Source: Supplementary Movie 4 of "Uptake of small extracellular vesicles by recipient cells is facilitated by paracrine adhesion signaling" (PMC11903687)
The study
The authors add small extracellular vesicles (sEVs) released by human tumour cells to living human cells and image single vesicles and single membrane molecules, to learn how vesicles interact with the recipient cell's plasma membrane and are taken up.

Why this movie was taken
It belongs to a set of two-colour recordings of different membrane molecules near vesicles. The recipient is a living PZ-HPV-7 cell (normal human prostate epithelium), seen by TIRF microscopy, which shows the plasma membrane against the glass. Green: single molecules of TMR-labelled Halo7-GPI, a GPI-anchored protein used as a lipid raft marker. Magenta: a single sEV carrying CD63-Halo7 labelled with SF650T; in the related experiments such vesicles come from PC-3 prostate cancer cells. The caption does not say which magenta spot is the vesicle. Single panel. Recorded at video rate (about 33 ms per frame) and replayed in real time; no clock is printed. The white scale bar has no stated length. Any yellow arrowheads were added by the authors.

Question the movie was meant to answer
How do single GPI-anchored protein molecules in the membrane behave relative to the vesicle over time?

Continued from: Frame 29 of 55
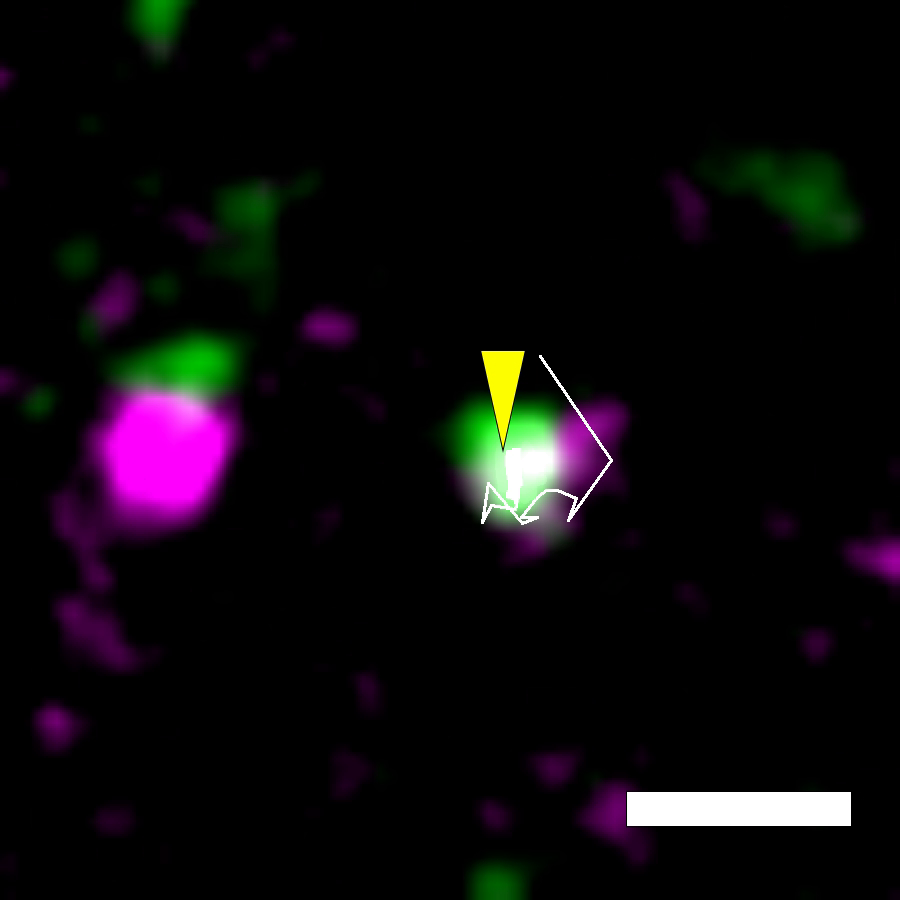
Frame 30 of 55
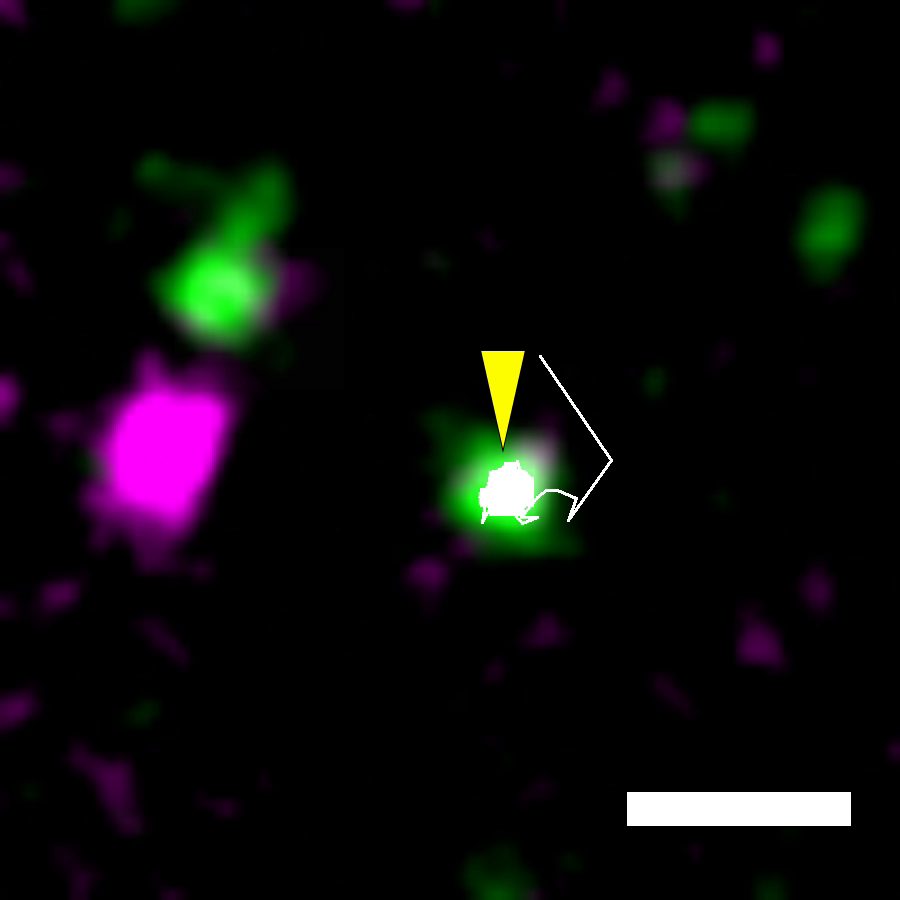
The Halo7-GPI molecule stays trapped at the dim CD63 patch: its bright, roughly round signal shifts only about 65 nm, back toward the earlier rim site. Because it moves between centre and rim without escaping, it probably explores a small shared holding zone, perhaps raft-like, that slows its lipid anchor without pinning it. The CD63 signal is now mostly hidden beneath GPI light, so the vesicle's exact overlap is uncertain. The authors' arrowhead is still present, for a fifth frame in a row, or about 170 ms.

The sharp-edged white area again sits on the GPI peak, as display saturation would, and hides the inner turns of the track. It reports high GPI brightness only, which could come from one slow molecule, or from two sharing the zone.

At the bright CD63 source, the rim contact is lost, while a strong GPI signal appears about a third of a scale-bar length beyond the rim, with a trailing extension. One molecule may have left, or another replaced it; retention there looks weaker.

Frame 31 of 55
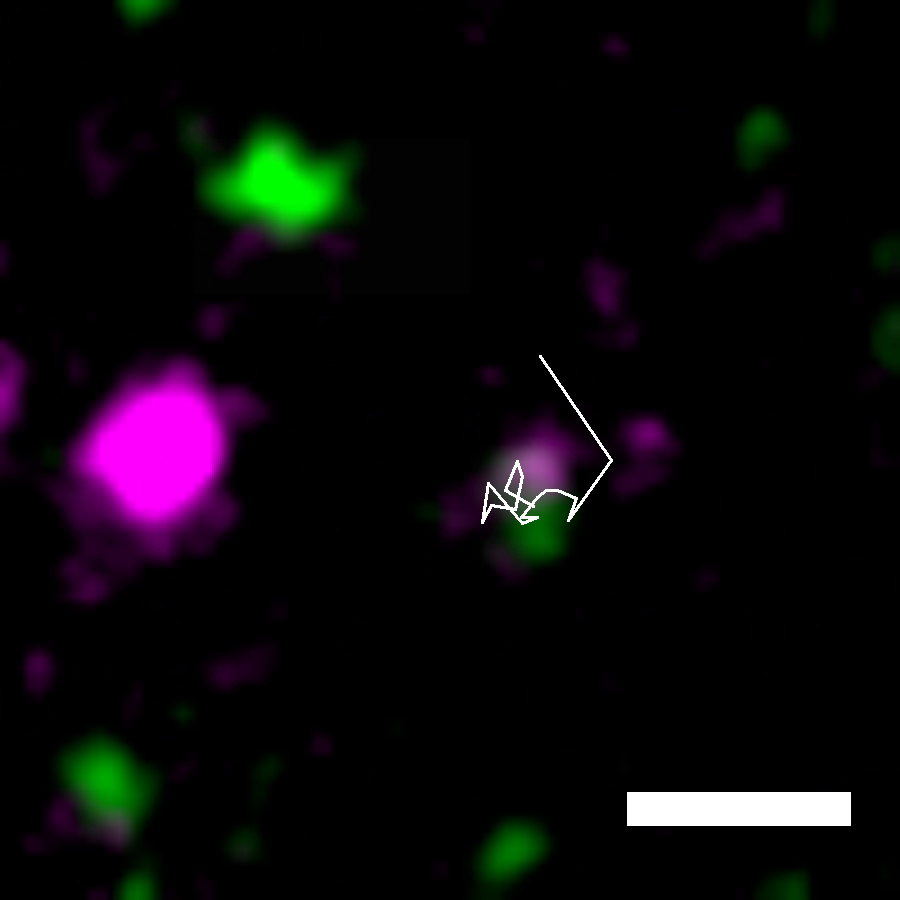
The Halo7-GPI molecule is shifting back to the edge of the dim CD63 patch, beside the site where its track first folded into a tight zigzag. The step is about 70 nm, so this second return to the rim supports a small holding zone that the lipid anchor roams without quickly leaving. The CD63 signal is visible again and still partly overlaps GPI light.

The GPI signal drops about fivefold in one frame. That could be blinking, or a second GPI molecule leaving or bleaching, and it is why the saturated white core disappears. The authors' arrowhead ends here too, closing a colocalisation of about 170 ms, although the molecule has moved no farther than in many earlier steps.

Near the bright CD63 source, the strong GPI signal now lies about half a scale-bar length farther away, in the direction of its earlier extension. If it is one molecule, it has diffused off quickly, further weakening the case for retention there.

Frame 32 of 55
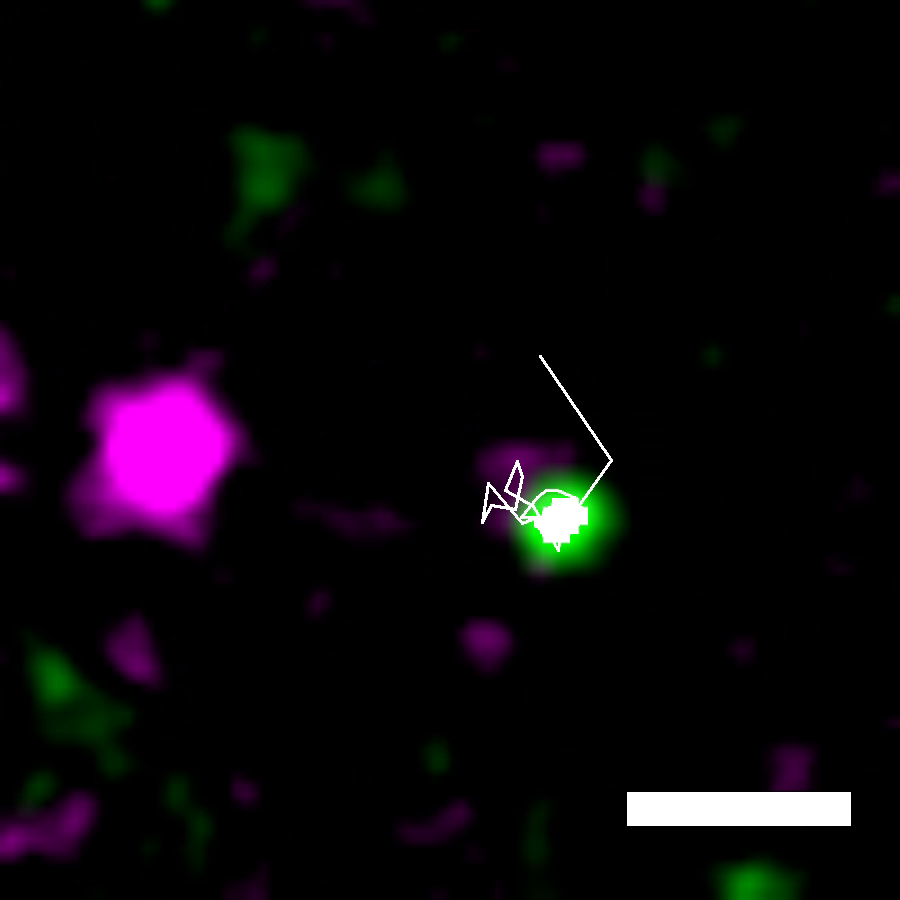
The Halo7-GPI molecule has crossed the edge of the dim CD63 patch and returned to about where it first slowed, roughly half a second earlier. This outward step, about a sixth of a scale-bar length, leaves only a narrow overlap with CD63. Its return favours a holding zone, perhaps raft-like, that extends around the vesicle's rim, although a slow random walk can also revisit old ground. The spot is again round and very bright, with a saturated white core, so permanent bleaching of a partner does not explain the previous dimming. Blinking, reduced motion during the exposure, or a second GPI molecule rejoining remain possible. That core lies away from most of the CD63 signal and has no arrowhead, so high GPI brightness does not depend on overlap with the vesicle.

No GPI signal touches the bright CD63 source. The strong GPI signal beyond it fades but barely moves, as with blinking or partial bleaching.

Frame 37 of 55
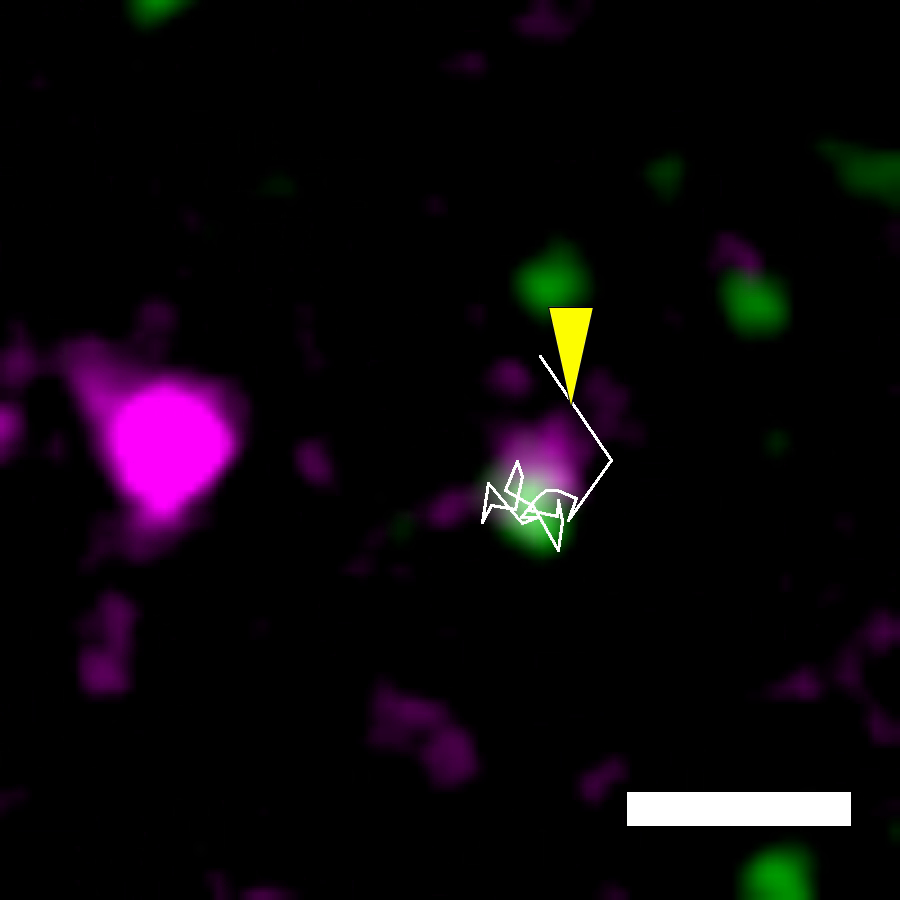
The Halo7-GPI molecule probably remains held at the dim CD63 patch, although its continuity is now less certain. It first edges toward the CD63 signal while still very bright, then almost vanishes in one 33 ms step. A weak GPI signal returns about 65 nm away and stays within roughly 20 nm for the next two steps, overlapping CD63 again as the arrowhead reappears. The authors' track runs through the gap, giving a stay of about 700 ms if this is one molecule. Blinking could explain the gap, but a fresh molecule entering the same holding zone would look alike.

Brightness recovers only partly over three frames, to about half its level before the gap. The same slow, partial recovery followed the first bright pause, so it does not by itself show that a second GPI molecule was lost. Blinking and short-lived pairing both remain open.

No GPI signal contacts the bright CD63 source throughout, weakening the case for retention there. Two other GPI molecules become compact and slow away from both sources, so pausing alone still does not require a vesicle; the prolonged stay is the stronger evidence.

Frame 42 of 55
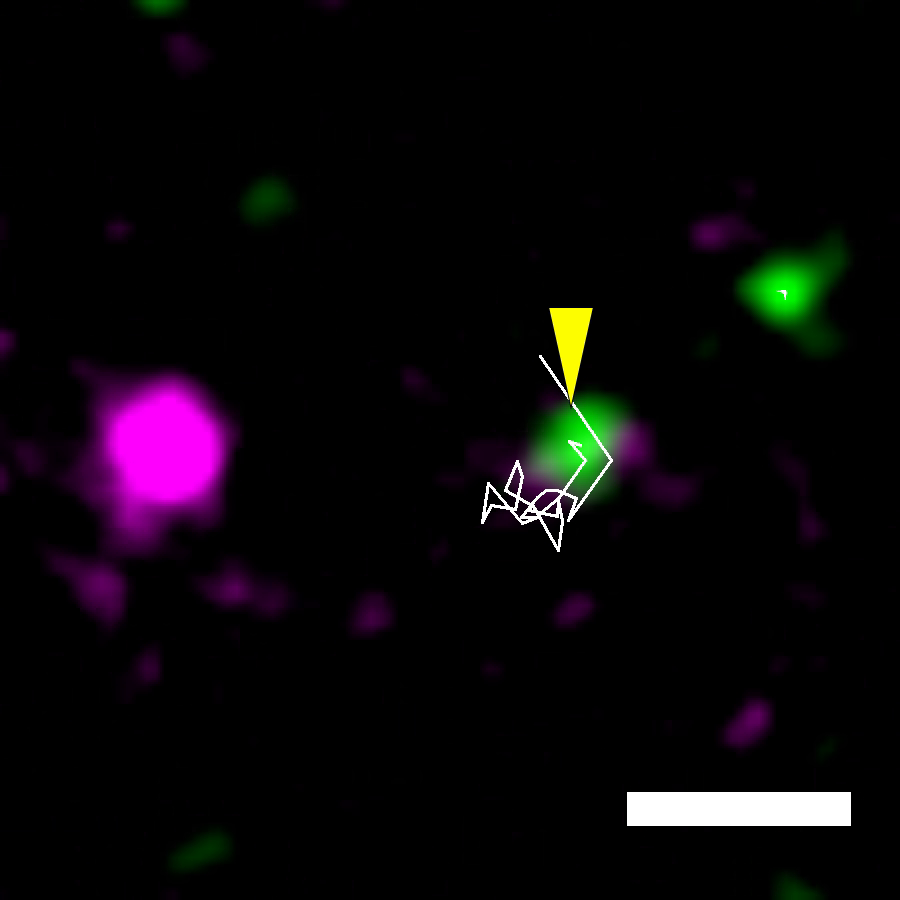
The Halo7-GPI molecule shifts to another side of the dim CD63 patch and slows again, so its retention now seems to extend around the vesicle rather than depend on one site. It barely moves at the old site, then crosses in two moderate steps, about 60 and 100 nm, and then slows through steps of about 55 and 25 nm. If the track follows one molecule, it has lingered about 900 ms. Several weak raft-like sites would explain this, as would slow diffusion within one zone; replacement by another GPI molecule remains possible. The authors' arrowhead stays on throughout, marking one continuing colocalisation.

The spot brightens just after the move, as faint nearby GPI signals disappear, then dims again. One may have joined it briefly, though blinking or slowing would also raise brightness. CD63 remains detectable beside GPI, more weakly and in fragments, so the vesicle's position is uncertain.

The bright CD63 source still gains no clear GPI partner, whereas one GPI molecule away from both sources stays fairly slow throughout. Its small white core there supports peak brightness, not colocalisation, as the meaning of those white areas.

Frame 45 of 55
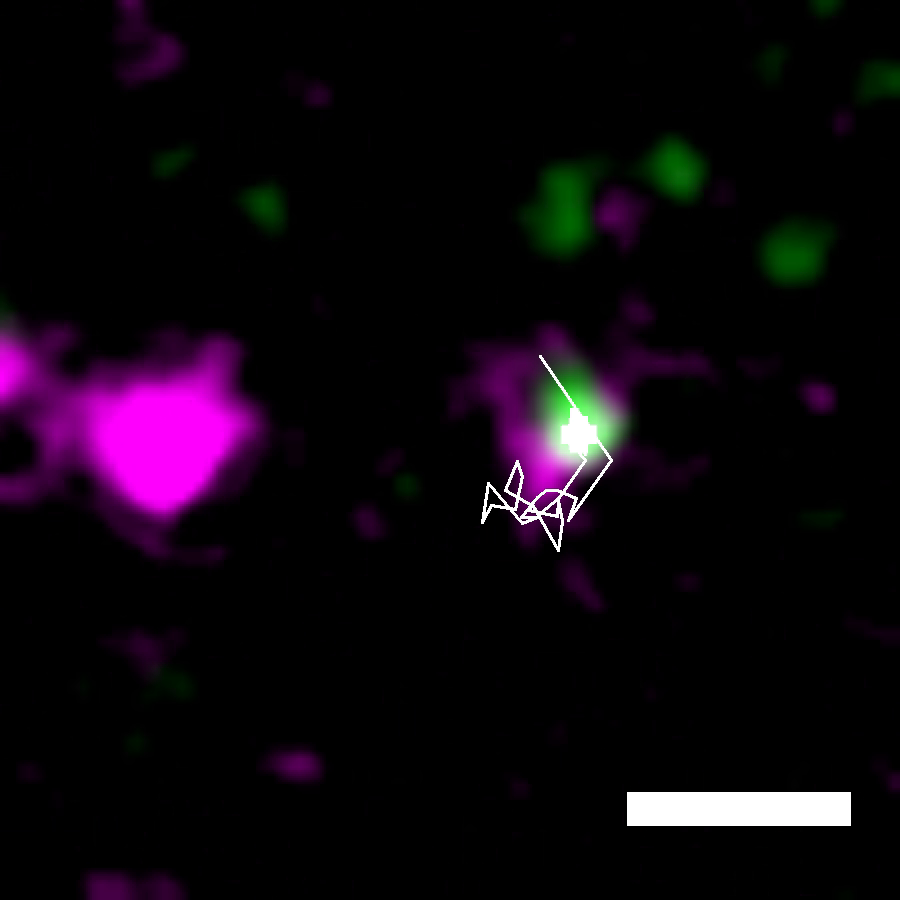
The Halo7-GPI molecule settles at its new site beside the dim CD63 patch, so the last move changed where it is held without freeing it. All three new steps are under 40 nm, and the first is barely detectable. If the track is one molecule, it has lingered here for about a second, which favours local holding over repeated chance passage. That does not require the vesicle, since the GPI protein Thy1 in other cells also stalls for up to a few seconds (PMC5691105). The authors' arrowhead ends at the last step, after about 270 ms, although the two labels still overlap.

The GPI signal jumps at the first step and keeps a saturated core. A second molecule may have joined, but slowing or blinking could also brighten it.

CD63 overlaps GPI throughout and ends broader and stronger on one side, so its earlier fragmentation probably reflected noise or fluctuating dye, not vesicle loss. The bright CD63 source broadens too, so this does not show CD63 gathering at the patch. That source still has no GPI partner, while the GPI molecule away from both sources stays slow but dims.

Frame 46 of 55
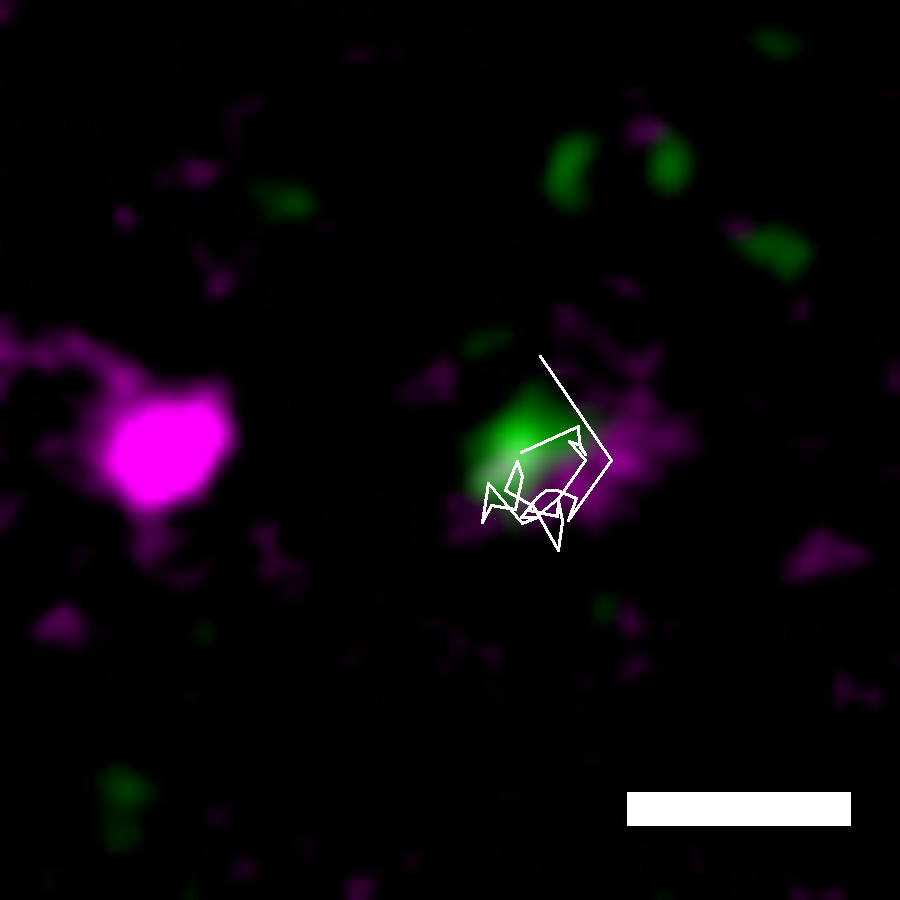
The Halo7-GPI molecule leaves the site where it had just settled and moves back across the dim CD63 patch, so that pause lasted only about 150 ms. After steps of under a tenth of a scale-bar length, it covers over a quarter in one 33 ms interval and ends beside a place its track visited earlier. Returning toward old ground instead of heading away fits a lipid anchor released from one weak, perhaps raft-like, site but still kept near the vesicle. A slow random walk could do the same.

Its signal loses the saturated core and spreads out, as expected for motion during the exposure, although a second molecule separating remains possible. The CD63 signal now lies mainly on the other side of GPI, leaving a narrow overlap. A source this weak is located so poorly that my earlier claim of several sites around its rim was too precise.

The bright CD63 source still has no GPI partner, while two GPI molecules away from both sources barely move.

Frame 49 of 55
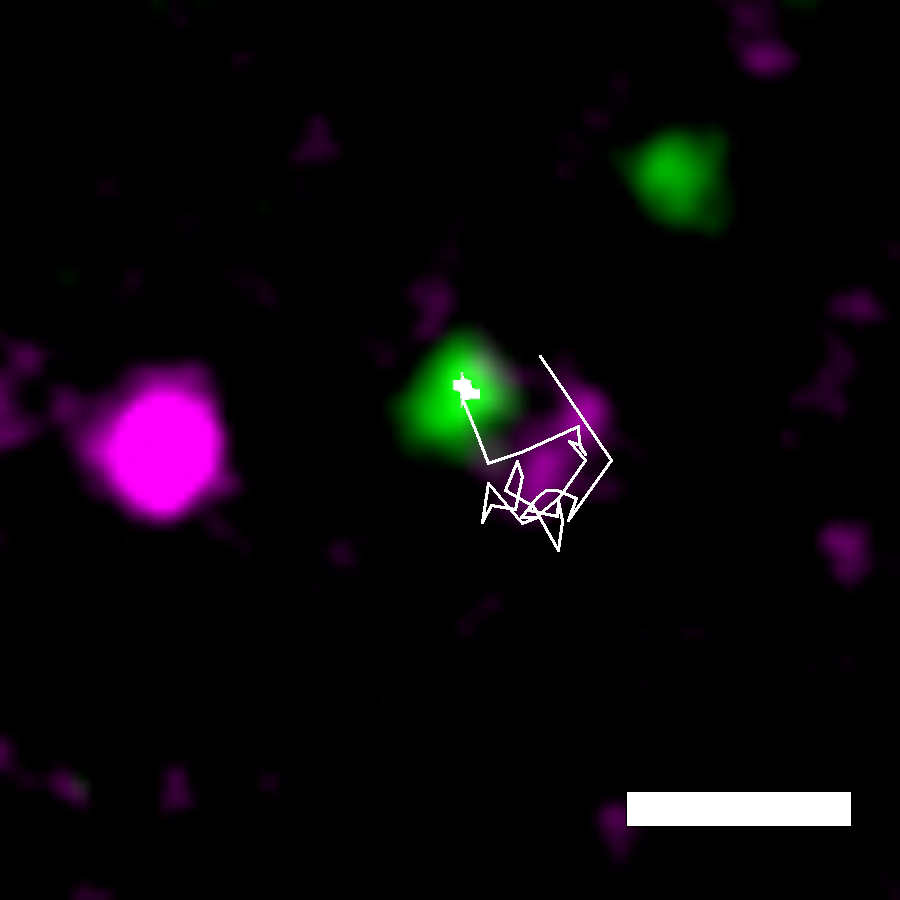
The Halo7-GPI molecule is now working its way off the dim CD63 patch after staying close to it for about 1.1 seconds, if the track follows one molecule. Three successive steps of about 70 to 90 nm carry it outside the area it had explored on that side, to roughly 250 nm from the patch's average centre. CD63 stays in place while its overlap with GPI shrinks to a faint fringe, so the lipid anchor is moving rather than the vesicle. Steps in one general direction, each longer than most of those taken over the patch, fit escape from a weak, perhaps raft-like, holding zone, but earlier excursions ended in return.

The GPI signal dims, then brightens to a saturated core even though its steps do not shorten. Slowing therefore cannot by itself explain brightness; blinking or a second molecule joining remains possible.

Away from both sources, the two slow GPI signals smear and are succeeded by one strong, broad spot, perhaps molecules meeting or a new arrival. The bright CD63 source still has no GPI partner.

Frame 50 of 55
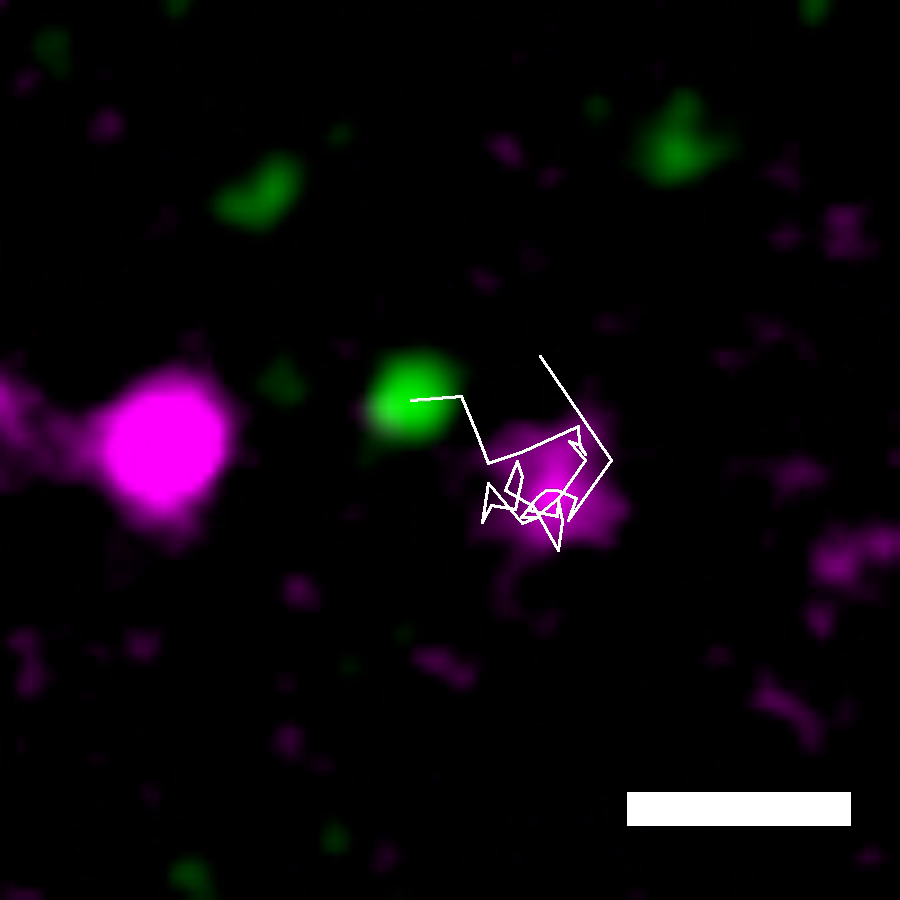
The Halo7-GPI molecule has now come free of the dim CD63 patch, ending a stay of just over a second if the track is one molecule. A further step of about 110 nm, the longest since it began to leave, takes it farther out, leaving a dark gap and no overlap. CD63 stays put and brightens, so the vesicle candidate remains while the lipid anchor leaves, as expected for weak, reversible trapping, perhaps in a raft-like zone, rather than stable binding. Return is still possible.

With GPI light gone, nearly all the tangled part of the track lies over the CD63 patch. The molecule therefore probably roamed beneath or very near the vesicle, and my emphasis on rim sites was overdrawn. The CD63 brightening is probably fluctuation of a weak source.

The GPI spot stays compact. Its steps are about twice those it took over the patch but well short of the 280 and 170 nm with which it arrived, so release has only partly restored its mobility. Away from both sources, a drawn-out GPI signal appears, while the broad one dims and changes shape.

